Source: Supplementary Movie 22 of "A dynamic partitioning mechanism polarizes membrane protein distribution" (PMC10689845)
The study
The authors image living cells, mainly Dictyostelium, to ask how proteins held in the plasma membrane are distributed over it, and use light to change what a membrane protein binds.

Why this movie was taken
It belongs to the optogenetic tests. Dictyostelium cells carry the transmembrane receptor cAR1 fused to CIBN (not itself fluorescent here), plus a cytosolic CRY2PHR-mCherry protein. Blue light (488 nm) makes CRY2PHR bind CIBN. The mCherry protein carries either a short +8 charged peptide (R+) or no peptide (control). The text cites this movie for both; the file seems to join separate clips, probably R+ first and control later, but the frames do not label them. Left: CRY2PHR-mCherry (magenta); middle: probably the F-actin marker (cyan; Lifeact- or LimE-Halo with a far-red dye, the paper names both); right: merge. Clock apparently in seconds, 0 = 488 nm switched on globally, then pulsed; '488 nm ON' is printed. Scale bar 10 µm.

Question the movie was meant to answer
Where is the mCherry protein before and during blue light, relative to F-actin and protrusions, and does this differ between clips?

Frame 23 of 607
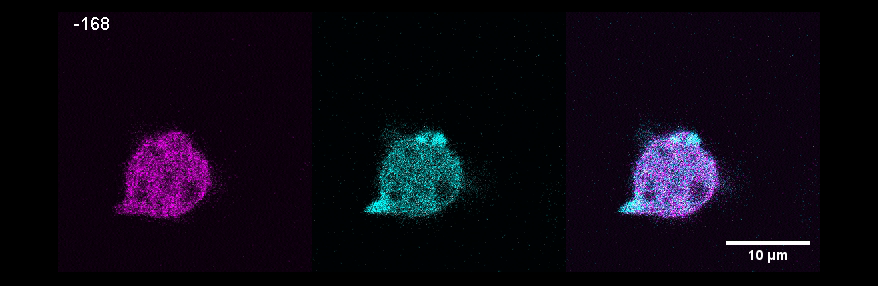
This Dictyostelium amoeba moves by locally polymerising actin, which pushes the membrane out into protrusions while the rest of the cortex stays comparatively quiet. Its plasma membrane carries cAR1, a seven-transmembrane cAMP receptor known from other work to be spread fairly evenly over the surface, here fused to the unseen CIBN anchor. Blue light will switch CRY2PHR to a form that binds CIBN, pulling the mCherry protein onto the receptor. The opening card calls this "Example # 1" of manipulating cAR1's binding affinity for back-state membrane, so it is very probably the R+ version, whose +8 peptide can also interact with the negatively charged inner leaflet. The test is whether the recruited complex stays uniform or sorts away from, or into, protrusions.

At −168 s the system is in its dark state. CRY2PHR-mCherry is mostly free in the cytosol, filling the cell body and leaving out round compartments, probably vacuoles or the nucleus. The edge is no brighter than the interior, so nothing suggests charge-based membrane binding before coupling to the receptor. The cell is already active without blue light: the probable F-actin marker concentrates in a pointed protrusion and in two neighbouring patches at another edge, perhaps a ruffle or the lips of a macropinocytic cup. CRY2PHR-mCherry shows no matching enrichment there.

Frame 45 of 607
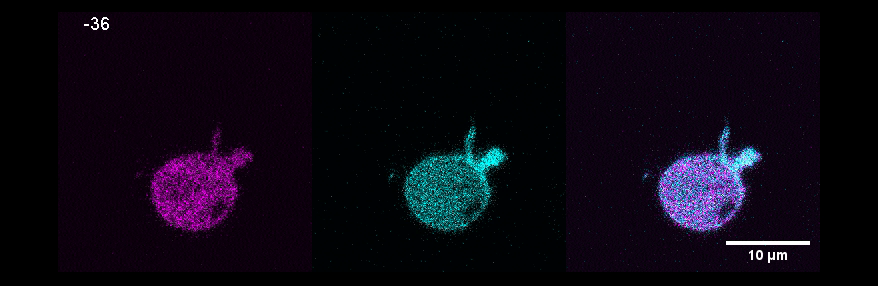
The cell runs a full cycle of its own protrusive activity in the dark, which gives the baseline for the light test. By −144 s it has built F-actin-rich ridges on one side and a fainter ruffle opposite. The ridges then spread and join into an almost continuous front by −108 s, while the opposite ruffle withdraws. The front is largely gone by −84 s, and the cell rounds up and stays quiet through −48 s. By −36 s a thin finger and a stubby, F-actin-filled knob have formed on the flank roughly opposite the lost front.

This suits an excitable Ras/PI3K–actin network, known from other work in Dictyostelium, which fires, spreads, shuts off and then probably passes through a refractory phase.

CRY2PHR-mCherry follows none of this: before light, edges rich in F-actin carry about as much of it as quiet edges. It enters the finger and knob dimly, as cytosol would, and the edge stays dimmer than the interior even when the cell is round, so if this protein carries the +8 peptide, the peptide alone does not gather it at the membrane.

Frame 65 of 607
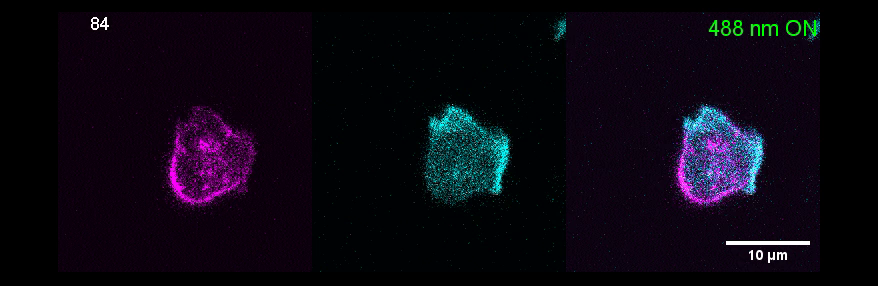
Blue light makes CRY2PHR-mCherry bind cAR1-CIBN, and the recruited complex then sorts away from the protrusions. It is cytosolic at −12 s. By 12 s the cytosol has dimmed and a thin rim outlines the cell body and, more weakly, the protrusions. A patch near the cell centre probably marks cAR1-CIBN in internal membranes such as the ER or Golgi.

Over the next minute the rim strengthens into a crescent along the rear, while the F-actin-rich edges stay weakly labelled. The finger and knob, already growing before the light, meanwhile broaden into a wide, two-lobed front.

If this is the R+ clip, the +8 peptide probably holds the receptor complex longer where the inner leaflet is more negative. In other Dictyostelium work, the back keeps more PI(4,5)P2 and negative surface charge than protrusions. Membrane folded at the rear could brighten the crescent too, so the control clip must show whether the peptide is needed.

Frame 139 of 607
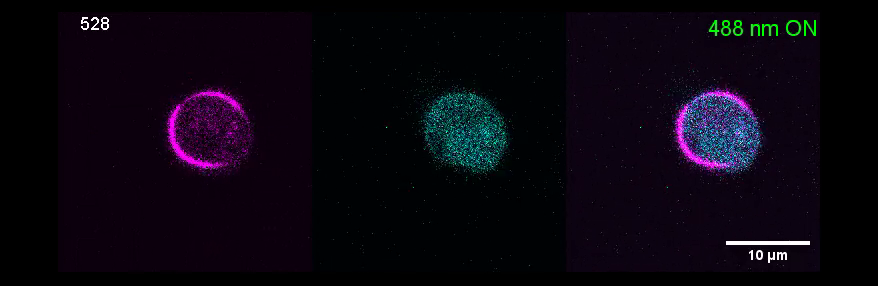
The cell now divides its membrane into complementary zones: the recruited cAR1 complex occupies quiet cortex, and F-actin occupies the protrusions. Over most of this interval, F-actin-rich edges carry only about 0.3 to 0.5 of the CRY2PHR-mCherry signal of quiet edges. At 156 s the crescent ends where the ruffled front begins. By 372 and 456 s the cell has two separate fronts, and the complex lies in two arcs along the smooth flanks between them. This weakens the folding explanation, since the smooth flanks are bright while the ruffled edges are dim. The second arc starts where an internal patch has lain against the edge since about 216–230 s, so internal receptor may have been delivered there, or may simply overlap the rim.

The actin network shuts off twice, near 300 s and again by 516–528 s, and the cell rounds up, but the complex does not become uniform. In the first pause the larger former front stays poor in complex for roughly 36 s, until actin fires there again. In the second, one former front loses its F-actin by 504 s and has largely refilled by 516–528 s, while the opposite one, quiet since about 516 s, is still nearly empty. A dense F-actin barrier is therefore not needed to maintain the asymmetry, and complex return is not a fixed delay after F-actin loss. Probably the two sites regain back-like inner-leaflet charge at different times, or differ in how fast receptor can diffuse back.

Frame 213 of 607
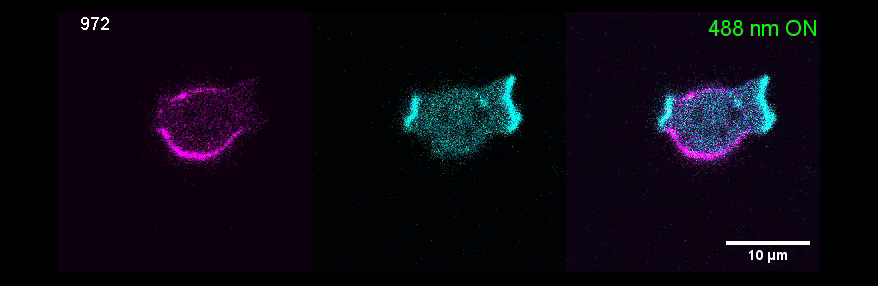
The zones prove reversible: the complex refills membrane where a front has shut off and leaves membrane where a new one fires. Actin first fires again on both former fronts, from about 552 s and strongly at 564–588 s, and the complex thins there once more. These fronts shut off around 600 s, and by 612 s CRY2PHR-mCherry nearly encircles the cell, including much of the side it avoided at 528 s. The side empty at 528 s was thus caught in a short pause between two firings, so its emptiness then does not show minutes-long recovery. The rim is still fairly even at 684 s. A broad front then forms by 756 s and is again poorly labelled; it loses most of its F-actin by 816–828 s, yet part of it is still dim and regains only about a third of the full rim signal by 888 s. Return after shutdown therefore ranges from about 12 s to a minute or more.

The strongest test is at the old back. By 900 s, a protrusion breaks through the complex-rich crescent, and by 972 s the F-actin-lined edge there interrupts it, leaving a strong arc on one flank and a weaker one opposite. High complex density therefore does not prevent firing. Probably local loss of negative inner-leaflet charge releases the receptor complex to diffuse away, though membrane expansion could add some dilution.

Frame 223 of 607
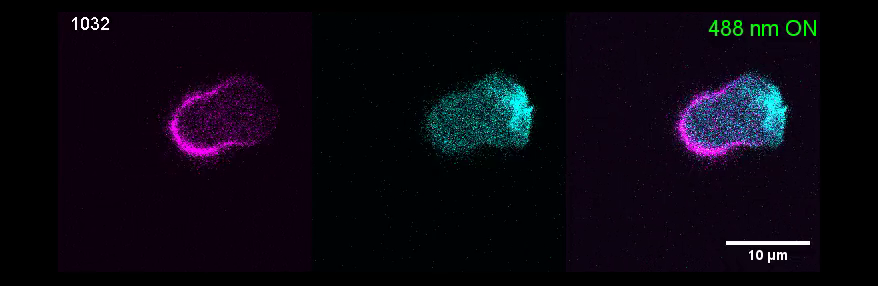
The cell resolves a two-front state into a single front-back axis, and the recruited cAR1 complex reoccupies the front that lost. The smaller front at the old back weakens by 984 s and has lost its F-actin edge by 996 s, yet the membrane there is still poor in CRY2PHR-mCherry. By 1020 s the complex spans this gap, though faintly, and at 1032 s it forms one continuous crescent around the rounded rear. F-actin loss therefore comes first and complex return follows within about 25–35 s.

This delay falls inside the range of about 12 s to a minute seen at the earlier shutdowns, some of them at larger fronts, so the width of the gap, roughly 4 µm here, does not by itself set the pace. Lateral diffusion of receptor complexes from both edges, once the inner leaflet regains back-like charge, could close it, though rebinding from the cytosol could contribute.

The surviving front stays poorly labelled while its F-actin edge indents between two lobes, then becomes a diffuse patch, perhaps a folding ruffle or closing macropinocytic cup. Competition between the fronts for shared components may explain why only one persists.

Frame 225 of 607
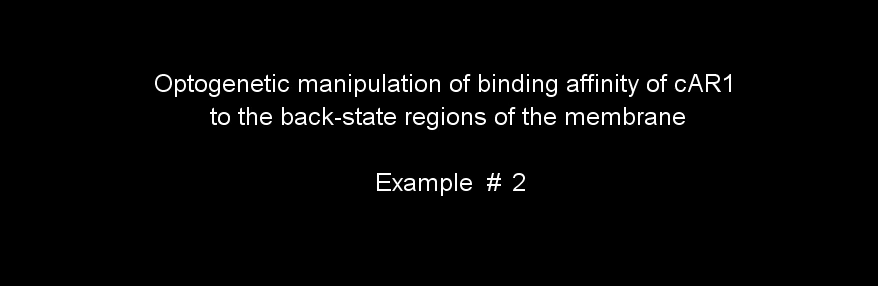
No cell is in view here, so the biology has not advanced: the first cell's record ends at 1032 s, with the recruited cAR1 complex still held in a crescent around the rear and F-actin gathered at the opposite front. The card repeats the title that opened the first clip, now as "Example # 2" of manipulating cAR1's binding affinity for "back-state regions" of the membrane. Both clips are therefore the same kind of experiment, very probably R+, and a second R+ cell rather than the control should come next.

The title gives the authors' reading: recruitment changes how strongly the receptor binds quiet, back-state membrane, presumably through the added peptide. That is their interpretation, not new evidence. A second cell can show whether the sorting is reproducible, but only recruitment without the peptide can show whether the charge is needed.

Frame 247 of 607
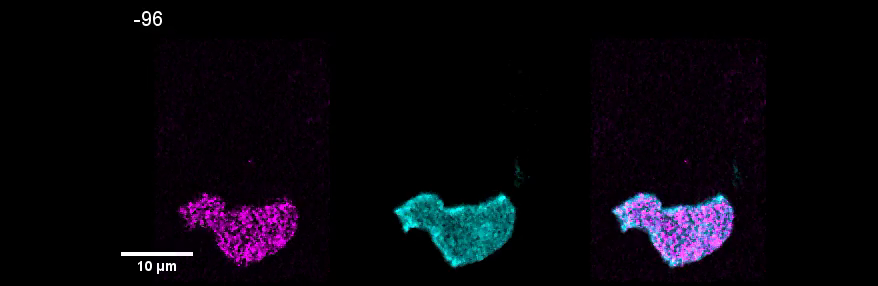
A second amoeba is in the dark state at −96 s, and its CRY2PHR-mCherry is cytosolic: the protein fills the body and the broad side lobe in grainy fashion, with no rim. The probable F-actin marker extends slightly beyond it as a thin cortical edge, so the mCherry protein is not measurably on the membrane before blue light. If this is an R+ cell, as the title suggests, the +8 peptide alone binds the inner leaflet too weakly or briefly to gather there, and any later membrane pattern should depend on coupling to cAR1-CIBN.

The cell is already polarised without light. F-actin is modestly enriched along the lobe, especially at its two pointed tips, and at corners of the main body. The marker is also strong in the cytosol, probably as unbound probe, so weak cortical differences are harder to read. One time point cannot show whether the lobe is extending or retracting.

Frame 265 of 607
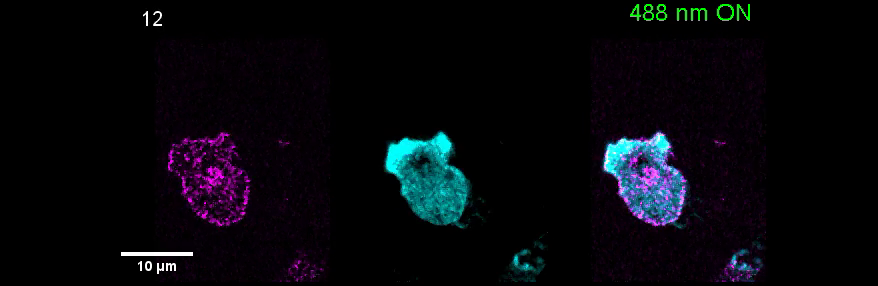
Blue light moves CRY2PHR-mCherry from the cytosol onto cAR1-CIBN in this second cell too. The protein stays cytosolic through −12 s, even as the cell reshapes and actin patches come and go. By 12 s the cell interior has dimmed, a thin rim outlines the body, and a patch has appeared near the centre, probably receptor in internal membranes as in the first cell. The rim continues patchily around the new front, so early recruitment probably follows the roughly uniform receptor, with little sorting yet.

The actin network was meanwhile choosing a front. The side lobe merged into the body by −60 s, and an F-actin cap grew at the opposite end by −36 s, then shrank to a stub by −12 s, leaving faint wisps, probably retraction fibres. Small protrusions on another flank gave way to a broad, two-lobed, F-actin-rich front by 12 s. Because patches were already there at −12 s, light need not have triggered it.

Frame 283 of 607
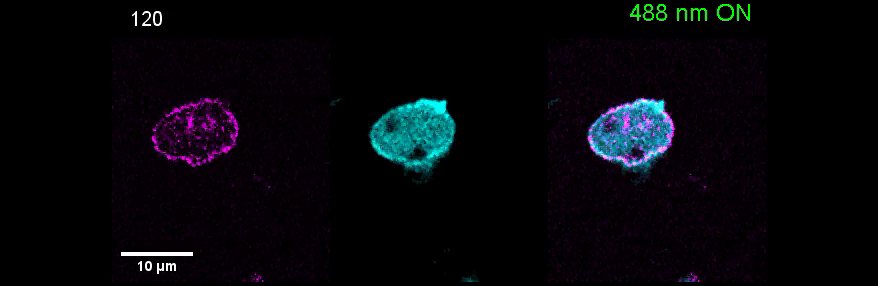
The second cell repeats the sorting seen in the first: the recruited cAR1 complex builds up on quiet membrane while F-actin keeps the fronts. Between 36 and 60 s the broad front splits into two diverging F-actin-rich lobes. The CRY2PHR-mCherry rim strengthens into a crescent around the rear, but stays patchy and weaker at the lobe edges. In this cell thin F-actin-rich edges already held only about 0.6 of the quiet-edge mCherry signal before light, so the rear crescent is better evidence of sorting than the dim lobes are. The concave membrane between the lobes, which has lost its F-actin, carries a thin rim, so the split probably leaves a small back-like zone.

By 84 s the rear has drawn in and the lobes sit at opposite ends, then both fronts shut off and the cell rounds up by 108 s. The complex now nearly encircles it, refilling the former fronts within about 24 s, as fast as the quicker refills in the first cell, though rounding may also help by drawing membrane together. Weak F-actin lines part of the rounded edge at 108 s and overlaps the rim there, so the two are not strictly exclusive. At 120 s a small F-actin-rich protrusion is firing, and the rim is weak at its tip.

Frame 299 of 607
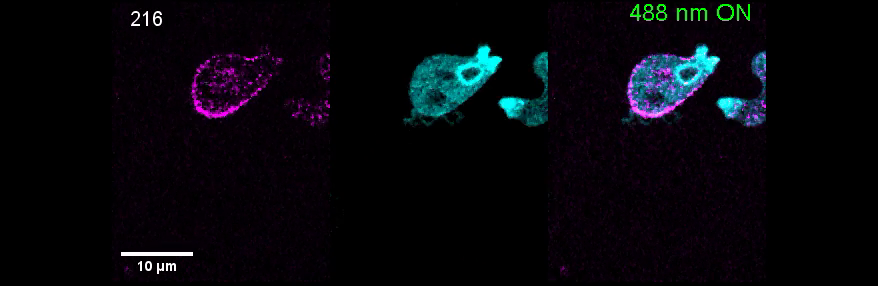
The second cell fires a new front from quiet, complex-covered membrane, and the recruited cAR1 complex again sorts to the rear. The small protrusion of 120 s probably becomes the narrow spike, several micrometres long, seen at 132 s; it broadens by 156 s into an F-actin-rich front, with a smaller one on the flank. CRY2PHR-mCherry is already sparse along the spike while the rear rim has changed little. The rear crescent strengthens later, through 180 s, so front depletion precedes rear build-up. This fits complexes leaving the front and being retained at the back by diffusion, although narrowing of the rear could concentrate them too.

By 204 s the front has shrunk and F-actin encloses a dark space, and by 216 s this ring sits behind two new F-actin-rich tips. It is probably a macropinocytic cup, or a newly closed macropinosome. The ring has little CRY2PHR-mCherry, as expected if it formed from depleted front membrane. Thin retraction fibres trail behind the rear.

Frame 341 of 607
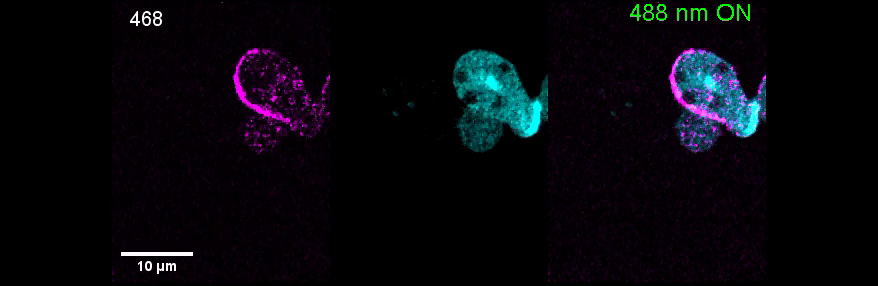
The second cell goes through more rounds of actin shutdown and firing, and the recruited cAR1 complex broadly tracks them. By 228 s a bare vacuole lies about where the ring was, as a macropinosome shedding its coat would leave, and by 252 s the tips have collapsed and CRY2PHR-mCherry is back around much of the rounded cell. Two F-actin rings, probably cups, form by 300 s and their membrane is again poor in complex. They are absent at 312 s, but all three cells change outline in the same 12 s, so a shift in optical section probably contributes; the rim has partly refilled by 348 s.

From 312 s F-actin appears where the cell meets its neighbours, although touching membranes hide which cell owns it. By 384 s it lines the complex-rich side and the two overlap there. An F-actin ring, perhaps another cup, forms at this contact by 408–432 s, and by 468 s that side has extended into a front with little complex, while the crescent stays behind it. Actin assembly can thus precede complex loss, perhaps by about a minute.

The small rounded neighbour shows dispersed mCherry without a clear rim, perhaps because it has little cAR1-CIBN. The larger neighbour carries a thin rim away from its F-actin edge.

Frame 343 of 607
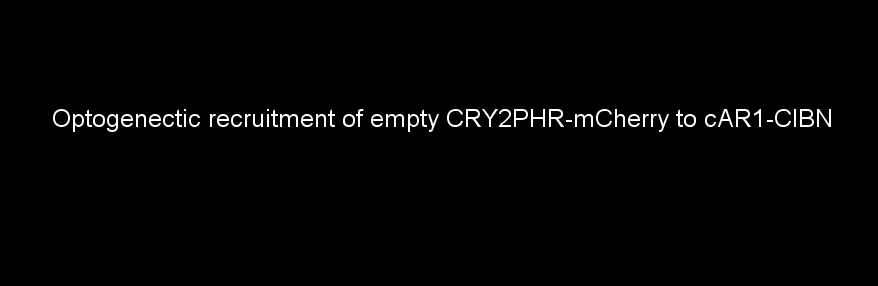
No cell is in view, so the biology has not advanced: the second cell's record ends at 468 s, with the recruited cAR1 complex in a rear crescent and F-actin at the opposite front. The card announces recruitment of "empty" CRY2PHR-mCherry to cAR1-CIBN, which is the control without the peptide. By elimination, both earlier cells almost certainly carried the +8 peptide.

The control keeps the receptor anchor, the light-driven binding and the mCherry protein, and removes only the positive charge. If charge holds the complex on back-state membrane, the empty protein should still leave the cytosol under blue light but line protrusions and quiet cortex about equally. If it too forms crescents and thins at F-actin-rich fronts, then membrane folding, CRY2 clustering or a bias in cAR1 itself would explain the sorting better. The fair comparison is in a cell with active protrusions, since a round, quiet cell would look uniform either way.

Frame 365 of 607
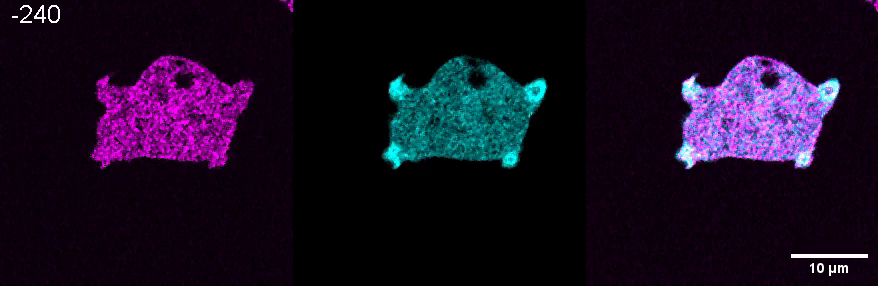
The control cell is in the dark state at −240 s, and its empty CRY2PHR-mCherry is cytosolic, filling the body in grainy fashion with no rim. It enters the protrusions without clear enrichment or exclusion, and leaves out two round compartments near the domed edge, probably vacuoles. The dark-state pattern therefore looks the same with or without the peptide, so any difference between clips should appear only once the protein is coupled to cAR1-CIBN.

The cell is well suited to the comparison because its actin network is already active. F-actin concentrates in four small protrusions at the corners, while the straight or gently curved cortex between them is quiet. One protrusion has F-actin around a dimmer centre, perhaps a small macropinocytic cup. The flat edges spanning the corners probably reflect a contractile cortex held between anchored tips. A single time point cannot show which protrusions are growing.

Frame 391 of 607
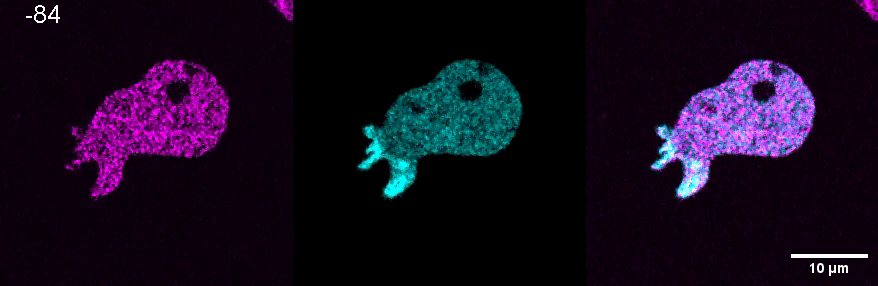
The control cell settles from four competing protrusions into one polarised axis, all in the dark. By −216 s F-actin is shrinking at three corners while the fourth enlarges, and by −192 s only that one is strongly active. The opposite side then relaxes into a smooth, round rear by −168 s. This supports the idea that the protruding tips held the flat edges under tension, and competition for shared actin regulators probably explains why one site wins.

The winning front keeps remodelling. An F-actin ring at its tip at −192 s gives way to two F-actin loops by −180 s, and one of these persists as a separate ring from −168 to about −132 s before it is gone by −120 s. These are probably successive macropinocytic cups; whether they closed or collapsed is unclear. New F-actin-rich fingers then extend from the same end, one broadening by −84 s. Meanwhile two vacuoles near the rear appear to merge by −120 s into one that enlarges to −96 s and is no longer there by −72 s, as filling and discharge of the contractile vacuole would look.

Empty CRY2PHR-mCherry stays cytosolic throughout, with no rim or rear crescent. The cell is thus polarised before recruitment, so the light test will start with a clear front and back to compare.

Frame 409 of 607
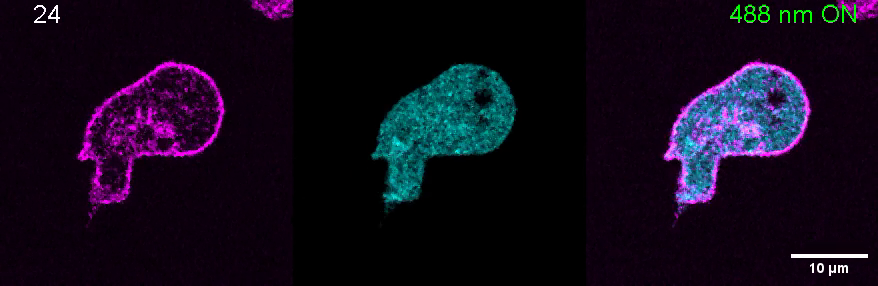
Blue light moves the empty CRY2PHR-mCherry onto cAR1-CIBN, so recruitment itself does not need the peptide. The protein is still cytosolic at 0 s; by 12 s the cytosol has dimmed and a rim encircles the cell, as fast as in the R+ cells, and by 24 s the rim is stronger. As in those cells, an internal patch appears, probably receptor in ER or Golgi membranes.

The rim follows the rounded rear, both flanks of the remaining protrusion and the small pointed corner beside it, with no obvious rear crescent. This fits a roughly uniform receptor, but it is not yet a decisive test. The R+ cells also began with little sorting, and this front has largely shut off: its F-actin-rich fingers were strong through −48 s, faded by −24 s, and left only weak signal by 24 s.

An F-actin spot seen at the protrusion tip at −24 s and near its base at −12 s may be a macropinosome moving inward, or two separate patches. The thin strands beyond the tip at 24 s are probably retraction fibres.

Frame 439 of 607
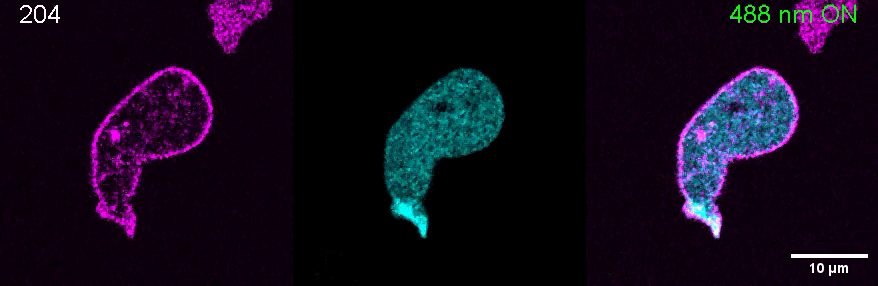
The control cell gives its first active-front test: a new F-actin-rich front forms, and the recruited cAR1 complex remains there. The old protrusion stays nearly free of F-actin enrichment and tapers by 144 s. F-actin then starts as a small spot at its tip at 168 s and becomes a strong, pointed front by 204 s. Empty CRY2PHR-mCherry lines that front about as well as the flanks and rear. No rear crescent has formed, whereas the first R+ cell had one within about a minute of recruitment.

This favours the peptide's charge, rather than CRY2 binding or cAR1 itself, as the cause of sorting. The front is under about 60 s old, however, and actin preceded complex loss in one R+ event. Folded membrane at the narrow tip could also raise the signal, so broader, longer-lived fronts are needed.

The neighbour keeps its mCherry dispersed under the same light, probably because it lacks enough cAR1-CIBN.

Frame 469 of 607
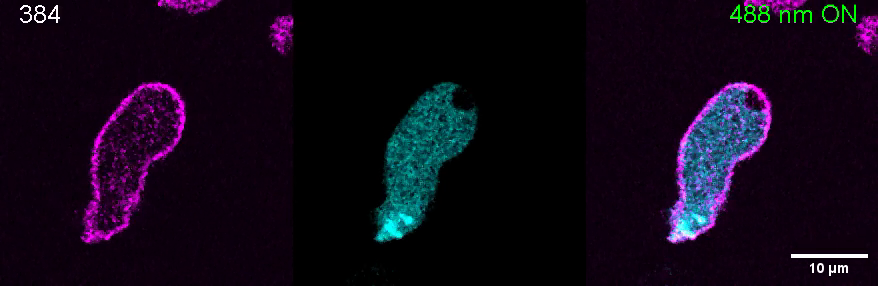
The control cell keeps its front active for three more minutes, and the empty cAR1 complex stays on it. The pointed front of 204 s gives way to two F-actin-rich horns by 240 s. These become blunt lobes around a cleft by 288–324 s, and by 360 s F-actin encloses a rounded region there. This is probably a macropinocytic cup cut in cross-section and then closing, though the lobes may simply have merged.

CRY2PHR-mCherry lines the horns, lobes and cleft throughout, at about 0.9 to 1.06 of the quiet-edge signal. In R+ cells, comparable fronts and rings were poorly labelled, so too young a front no longer explains the difference, and the peptide's charge is the better explanation for sorting. Folding may still brighten the narrow horns. The rear rim looks slightly stronger at 360–384 s, but without depletion at the front.

Vacuoles near the rear cycle meanwhile: one shrinks against the membrane at 288 s and is gone by 300 s, consistent with contractile vacuole discharge, and another is at the membrane by about 360 s and stays large through 384 s. Other work places the contractile vacuole at the rear of migrating cells (PMC9344532).

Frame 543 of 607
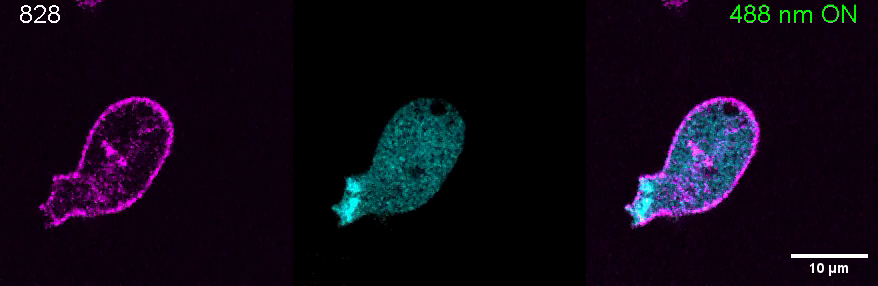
The control cell keeps firing and shutting off its front at the same end for more than seven minutes, and the empty cAR1 complex stays on the protruding membrane. An F-actin-filled knob at 456 s carries CRY2PHR-mCherry, as does the thin F-actin-rich sliver at 528 s. The clearest test is a probable macropinocytic cup. A separate-looking, doubly labelled piece at 660–672 s joins the front by about 700 s, so it was a protrusion whose connection lay out of focus; at 708 s it and the front form two F-actin-rich lips, which close into a dense knob by 732 s. Both lips carry CRY2PHR-mCherry, whereas the ring in the second R+ cell was nearly bare. The 756–828 s front is labelled too.

Uniformity is not strict: as F-actin weakens between 552 and 600 s the front falls to about 0.6–0.8 of the flank signal, then recovers by about 650 s. It never clears as R+ fronts did, which strengthens the case for the peptide's charge, although apposed membranes may brighten thin pieces.

The cell's outline enlarges by about a quarter to a third between 528 and 552 s, so the internal patches that appear then probably come partly from a changed optical section. The rear vacuole grows until 444–456 s and is gone by 468 s, consistent with contractile vacuole discharge, and smaller filling cycles follow.

